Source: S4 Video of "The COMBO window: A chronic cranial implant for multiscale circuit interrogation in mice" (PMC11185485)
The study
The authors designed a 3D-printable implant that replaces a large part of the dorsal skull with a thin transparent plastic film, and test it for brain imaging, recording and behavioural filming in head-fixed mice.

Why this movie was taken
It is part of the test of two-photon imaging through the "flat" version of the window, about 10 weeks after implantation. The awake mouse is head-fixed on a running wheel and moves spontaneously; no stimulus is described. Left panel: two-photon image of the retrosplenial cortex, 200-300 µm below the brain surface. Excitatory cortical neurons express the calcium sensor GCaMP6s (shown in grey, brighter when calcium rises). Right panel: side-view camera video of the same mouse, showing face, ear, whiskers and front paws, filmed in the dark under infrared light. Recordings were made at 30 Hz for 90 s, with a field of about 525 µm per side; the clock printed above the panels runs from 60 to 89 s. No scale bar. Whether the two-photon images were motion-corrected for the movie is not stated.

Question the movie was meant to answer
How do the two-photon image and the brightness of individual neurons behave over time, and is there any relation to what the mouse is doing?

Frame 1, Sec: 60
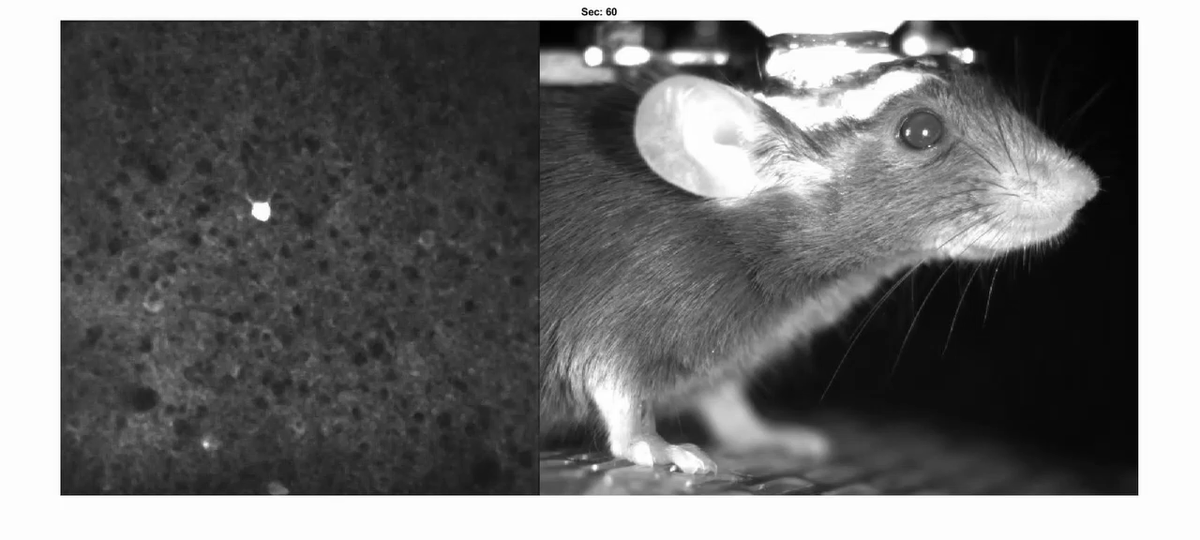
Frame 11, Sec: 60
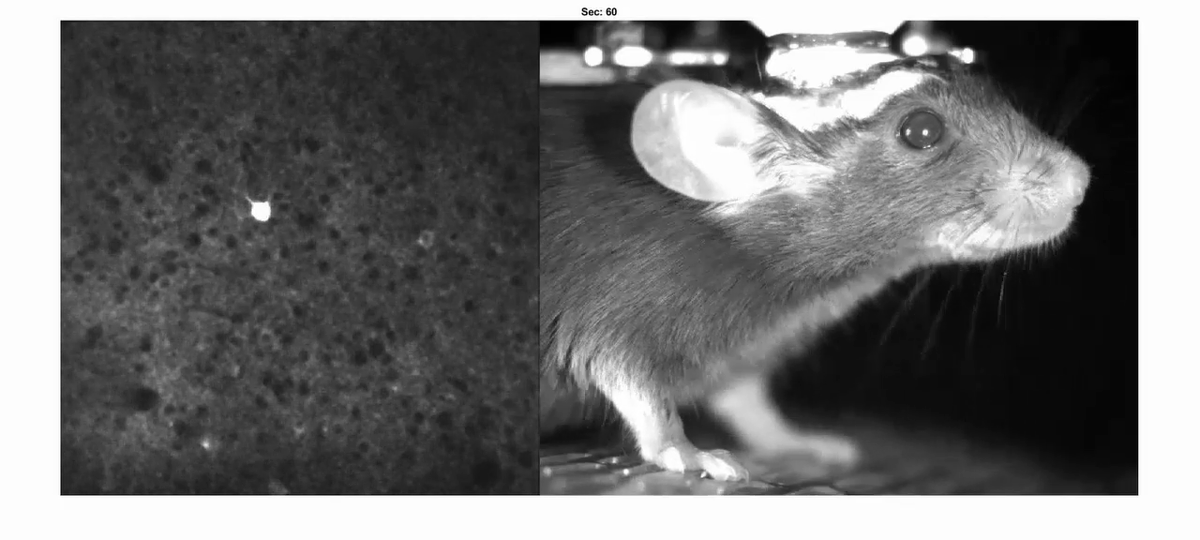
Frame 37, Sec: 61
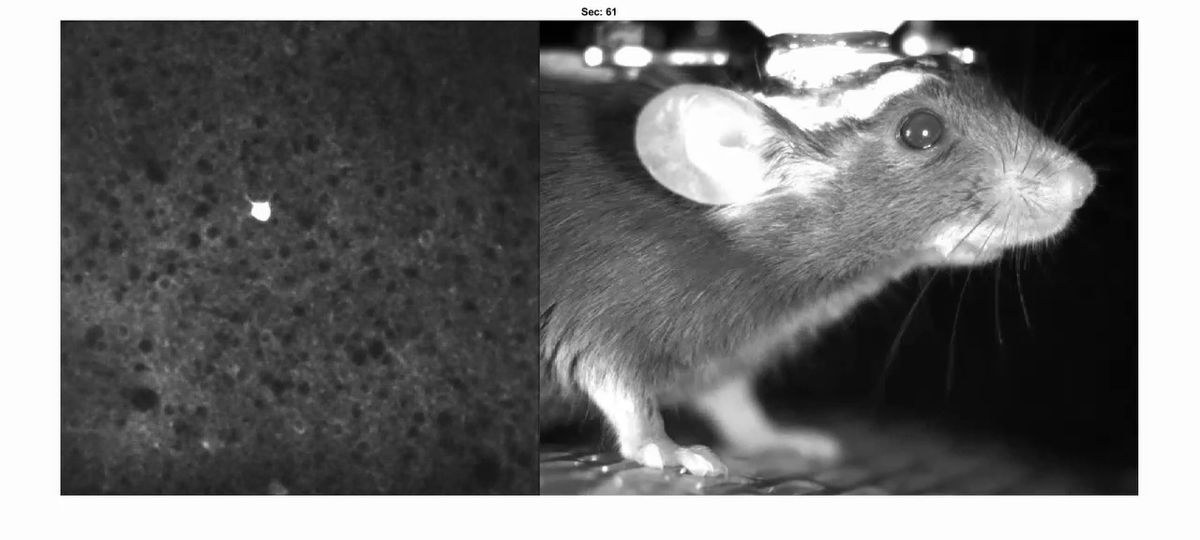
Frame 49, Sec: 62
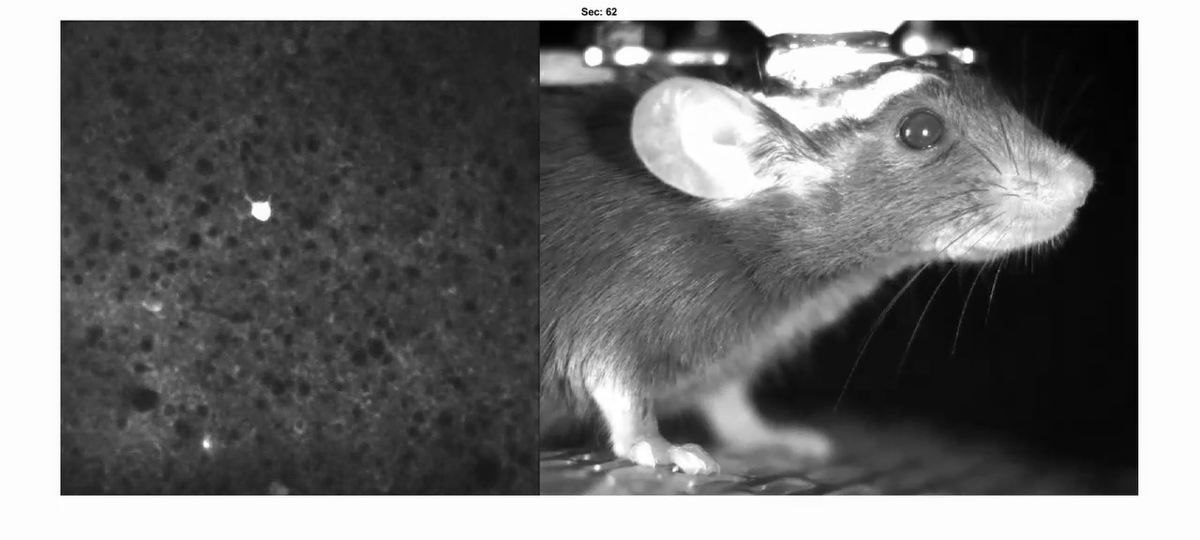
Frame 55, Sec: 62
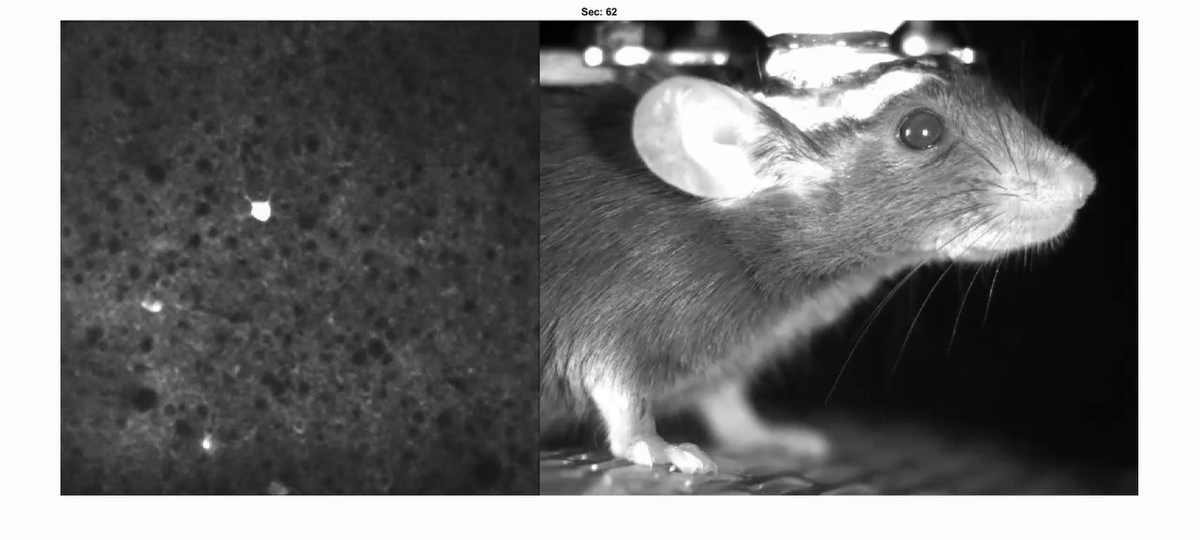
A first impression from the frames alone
One neuron recurs in standing and rest but is missing through the walk. Seen: a ring at the same relative place is visible in sampled standing frames (11, 21, 123, 144), strongest just before the first step. I cannot find it in sampled walking frames (about 185-389). It returns at rest (501, 512, 519, 635-655, 696, 717). The notes treat its later appearances separately and do not link them to the pre-walk flare. Established: other work reports a minority of retrosplenial excitatory cells that fall with running speed. Inference: it may be an immobility-preferring or locomotion-suppressed cell, with a last burst before movement starts. A depth shift during running that takes it out of the plane is the main alternative.

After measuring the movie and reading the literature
Rest-active neuron, very probably already plotted
One brain cell flashed several times while a mouse stood still and hardly at all during its one filmed walk, but it stayed in view, chance timing could explain the gap, and its trace is very probably already plotted in the paper.

In mouse retrosplenial cortex some excitatory neurons are more active during running and others during standing. The first reader singled out one neuron that seemed to vanish during the walk, after a flare just before the first step.

Two things count against that reading. The neuron does not vanish: averages of 15 frames show its ring and dark nucleus in every walking block. And its link to walking is not significant: correlation with paw motion is -0.44, but 20% of time-shifted controls are as negative.

What is seen is one cell and one walk. The flares at frames 143 and 705 share a centroid within 0.3 pixel. Six of seven detected peaks fall outside the walk (frames 151-405); the seventh, at frame 243, is small and coincides with both a slowing of the paws and image movement. Ring brightness in most walking windows is close to quiet rest (72-74 against 73-75), while the surround is brighter, which lowers contrast. Contrast between ring and nucleus also falls somewhat, so a slight focus change cannot be excluded. A full loss from the plane is unlikely: local image similarity to first standing is as low at later rest, when the cell flares again. The quiet state outlasts the walk by about 3 s.

The cause is untested. Across 130 variable spots only four pass the shift test as negative, no more than chance, and this cell is not one of them. One walk cannot separate suppression from sparse firing.

The paper reaches further. The walk, its dip and a later twitch fit the second run in Fig 4e, so that panel appears to show this session. The first 'least correlated' trace has six readable peaks in this interval; this neuron is the only one of 130 spots to match all six within 0.5 s. Two small movie peaks were not read in the figure, and several bump heights differ, so identity is inferred, not proven. If it holds, the cell is also mostly low in the first run, but with 1-2 of about 14 events falling in running the excess at rest is still compatible with chance (p = 0.12-0.31). No event falls in the 6 s before that run, so the 'last burst' occurs before one of two runs.

The class is known: 44% of the paper's retrosplenial cells are negatively correlated with locomotion, and PMC7438634 finds 17.1% in darkness by shuffle test.

Verdict: a real, in-plane, mostly rest-active cell; suppression plausible but unproven; nothing new beyond one untested flare.

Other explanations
1. Chance timing of sparse events. For: p = 0.20, binomial p = 0.12-0.31, silence ~3 s past the stop. Against: inferred Fig 4e trace is mostly low in 2 of 2 runs. 0.45.
2. Depth shift. For: ring contrast falls, image correlation drops at walk onset. Against: patch correlation with first standing is 0.75-0.81 in the walk and 0.76-0.79 at later rest, where the cell flares; ring and nucleus persist. No volume stack exists, so a small dimming is not excluded. As main cause 0.05; as contributor 0.3.
3. Different cells. Against: centroids within 0.3 px. <0.02.
4. Brighter neuropil lowers ring contrast, so the ring looks missing in stills. For: surround 58 to 62-65 with ring nearly unchanged. Does not explain the lack of large transients. Contributor 0.9.
5. Pre-movement burst. For: 1 of 1 walk in the movie: rise frame 121, peak 143, face 145, paw 151. Against: the flare at 705 has no walk in the 0.5 s left; a smaller rest transient (623) comes without paw movement; in the inferred Fig 4e trace 0 events fall in the 6 s before the other run (last at 27.4 s, onset 33.7 s), i.e. 1 of 2 runs. 0.07.

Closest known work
PMC11185485 (source, opened): same class, same session and very probably same cell. Left over: a time-shift test on this cell (negative) and the check that it stays in plane.
PMC7438634 (opened), nearest independent paper: layer 2/3 CaMKII cells of mouse RSC in darkness, 17.1% negative and 25.9% positive with run speed (10 fields, 5 mice, shuffle test), some 'active in darkness and reliably suppressed by locomotion'. Same phenomenon; differs in being a population study, with nothing on a pre-walk burst in the passages read.
PMC8967903 (abstract only): negative speed correlations in anterior higher visual cortex; different area.
Left as new: nothing but an untested single pre-walk flare.

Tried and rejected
Different cells: centroids agree. Repeated or spliced two-photon frames: none among 360 kept. Lateral drift: at most ~2 px, corrected before tracing. Twitch-driven rest events: correlation at rest with paw -0.03, face 0.01. Positive control: the same traces show walking transients in neighbours such as (342,163) and (299,428), r = 0.72 each. Population check: naive Pearson p < 0.001 checks of 130 spots negative; circular shift at p < 0.05 keeps 4, below the ~6.5 expected by chance, and this cell (p = 0.21) is not among them; 51 of 130 pass as positive. Many of the 130 spots are neuropil or processes, so this is not a cell census.
Not runnable here: volume stack, wheel speed, full 90-s raw data. Limits: every second frame decoded; lag-1 autocorrelation 0.89 between kept frames, so onsets are uncertain by some frames; figure times hand-read.

